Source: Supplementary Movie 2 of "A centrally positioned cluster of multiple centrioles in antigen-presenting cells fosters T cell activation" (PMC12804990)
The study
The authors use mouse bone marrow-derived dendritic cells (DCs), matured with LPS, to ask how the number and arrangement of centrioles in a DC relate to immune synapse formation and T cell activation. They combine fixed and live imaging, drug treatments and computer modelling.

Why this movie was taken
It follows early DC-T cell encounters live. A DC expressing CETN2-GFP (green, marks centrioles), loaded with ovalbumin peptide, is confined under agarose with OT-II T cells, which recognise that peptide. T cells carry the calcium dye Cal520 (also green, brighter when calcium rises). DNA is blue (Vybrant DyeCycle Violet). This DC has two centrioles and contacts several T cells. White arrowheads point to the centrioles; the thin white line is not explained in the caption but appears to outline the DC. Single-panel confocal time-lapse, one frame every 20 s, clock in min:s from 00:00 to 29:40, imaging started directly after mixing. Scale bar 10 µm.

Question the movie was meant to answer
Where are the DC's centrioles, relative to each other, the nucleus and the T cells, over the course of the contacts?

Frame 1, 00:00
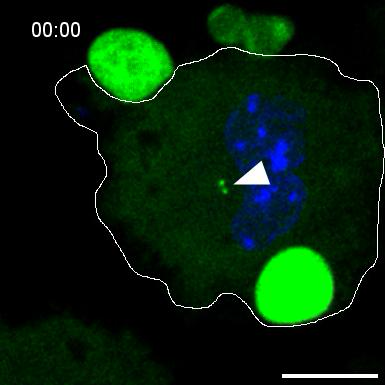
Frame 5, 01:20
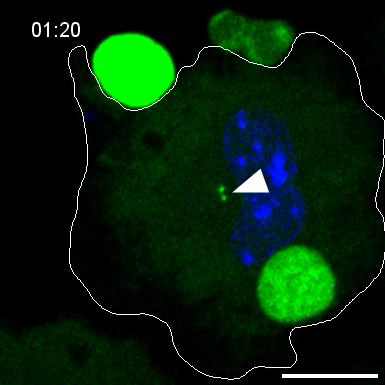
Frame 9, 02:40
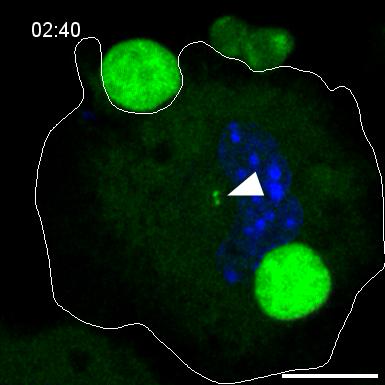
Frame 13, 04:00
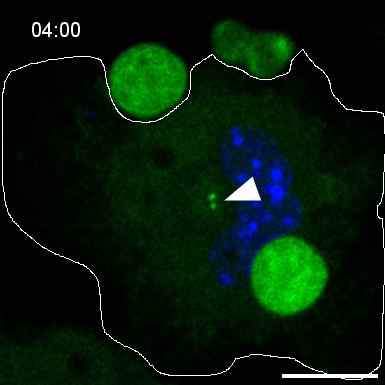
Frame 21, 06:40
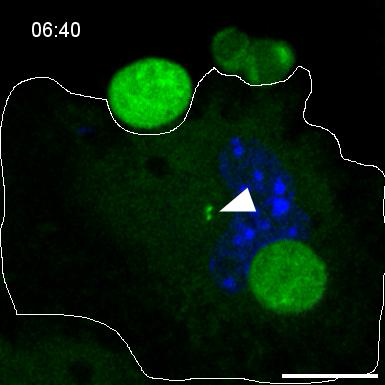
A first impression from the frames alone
Landmarks inside the DC travel inward with the pocket T cell, as if one flow carries both. Frames: a faint DNA-dye spot and a dark, GFP-excluding vacuole lie deep to the pocket T cell. By eye, both stay roughly 7 µm from that T cell's centre while all three move several µm inward; by 15:00 the vacuole has moved about 6 µm and the T cell about 7 µm. The notes leave open whether the T cell is drawn in or the DC slides over it. Co-movement with intracellular landmarks favours the T cell being coupled to DC cortical or cytoplasmic flow over crawling by itself. Established: retrograde actin flow can move surface-bound ligands and receptors centripetally. Inference: the DC may gather its partners this way. Whole-field drift could produce part of the shared motion.

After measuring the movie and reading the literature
Bound T cell and DC landmarks converge loosely
In one dendritic cell, a stuck T cell and two internal landmarks all shift several micrometres inward, but at different times and speeds, so the movie does not show that a single internal flow carries them.

The claim is that a T cell in a pocket of the DC margin, a DNA-dye spot and a dark vacuole move inward together, so one DC flow carries all three. The tests it really needs, an actin reporter, z and inhibitors, cannot be run on this file. The test that can be run, step correlation, came out against it in the main phase.

The raw impression has a basis. By 15:00 the T cell has moved 7.3 µm, the vacuole 6.8 and the spot 10.8, and both landmarks stay about 7-8.5 µm from the T cell. But equal distance hides sliding. In the first six minutes the T cell travels over 3 µm and the spot about 1. The spot then moves 6 µm in five minutes, nearly twice the T cell's pace, and ends beside the vacuoles (27, 33). In Movie 4 a dark spot 19 µm from a T cell keeps its distance as well as one 8 µm away, so constant distance is a weak sign of coupling (38).

In frames 1-46, 0 of 2 landmarks show steps correlated with the T cell beyond chance (0.08 and 0.16 after regression), while a planted companion is recovered at 0.97 (27). A slow shared trend would escape this test. In frames 46-75 partial correlations do appear (0.49, 0.62), in the reader's favour, but the T cell then moves only about 1 µm and correlates with the nucleus and centrioles too (27, 37).

What is seen in this one DC is a general gathering. Four of five tracked objects, including two of three T cell bodies, come nearer the centrioles in 15 minutes; the GFP-rich area shrinks by about a third by frame 31 while the outline grows (27, 37). I favour a gathering cell body with loosely attached T cells, at only 0.45: the pocket T cell's early steps do not follow centrioles or nucleus either, the top body keeps its distance from the centrioles at first, and drift is unquantified without a fixed marker. Cause is untested.

One residue is worth keeping. In frames 46-71 the top body moves 3.2 µm down and the lower T cell 2.6 µm up while the centrioles hardly move, which drift cannot do. The pocket T cell barely joins in, so it is not one uniform flow.

In Movies 1, 3 and 4, 0 of 4 T cells are drawn over the DC; one ends 1.9 µm nearer the nucleus (23, 38). Supplementary Fig. 7 shows frames of this cell and plots centriole distances only (28). The nearest opened paper is bead transport by actin flow (35); BMDC retrograde flow is also reported (29). The single-flow reading is not supported.

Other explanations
1. One DC cortical or cytoplasmic flow carries T cell and landmarks (first reader), about 0.15. For: steady P-V and P-S distances, V's similar timing, partial correlations in frames 46-75. Against: 0 of 2 landmarks pass the step test in frames 1-46; the spot lags then outruns P; spot and vacuole converge; distant dark spots in Movie 4 keep distance just as well (27, 38).
2. Surface retrograde flow, or the DC sliding over them, brings in T cells independently of the landmarks, about 0.2. For: frames 46-71, B goes 3.2 µm down and L 2.6 µm up, both toward the middle, with C nearly still (0.3 µm) and the traced margin above B moving outward (14, 27, 37); drift cannot do both. P-B partial 0.27 (frames 1-46) and 0.52 (46-75). Against: P moves only about 1 µm then (1 of 3); no actin or z; the outline's origin is unstated.
3. Field drift or stage movement as the main cause, about 0.08: neighbour edge goes 3.4-4.3 µm the same way, but P-L distance falls 28.9 to 17.3 µm (11), which drift cannot do.
4. T cells crawl by themselves, about 0.12: not excluded, and fits the lack of step correlation; P does not consistently lead.

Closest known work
PMC5299216 (opened, 35), nearest: beads on fibroblast lamellipodia move toward the nucleus at about 47 nm/s, like actin. Same: surface object moves inward. Differs: bead, actin imaged; P averages about 8 nm/s here, with no actin.
PMC13220446 (opened, 29): LPS-matured BMDCs on anti-MHCII/CD40L show retrograde actin flow, yet CD40 centralisation is said not to be driven by it. Differs: molecules, not whole T cells.
Abstract only: PMC12307229 (30, central actin pool pushing outward), PMC5404712 (24, DC actin stabilises T cell contacts).
Left as new: only a description of whole T cells nearing the middle of one spreading DC. Eight searches found no paper tracking DC landmarks with bound T cells; they match titles and abstracts only.

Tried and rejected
- Subtracting a reference track gave P-V 0.5-0.6 (13); rejected because a shared noisy reference inflates correlation; regression gave 0.16 (27).
- Old B track (11-14, 27) rejected after overlay; its P-B 0.43/0.37, and B moving 3.7 µm in frames 46-71, became 0.29/0.27 and 3.2 µm (37).
- First centriole track failed (7, 11), reseeded (13); displacements to C in a check are superseded.
- Neighbour's vacuole left the field; its edge was used, but that cell is motile. Endoplasm edge at x 300-350 too noisy (27).
- Vacuole identity not trusted after about frame 73 (33).

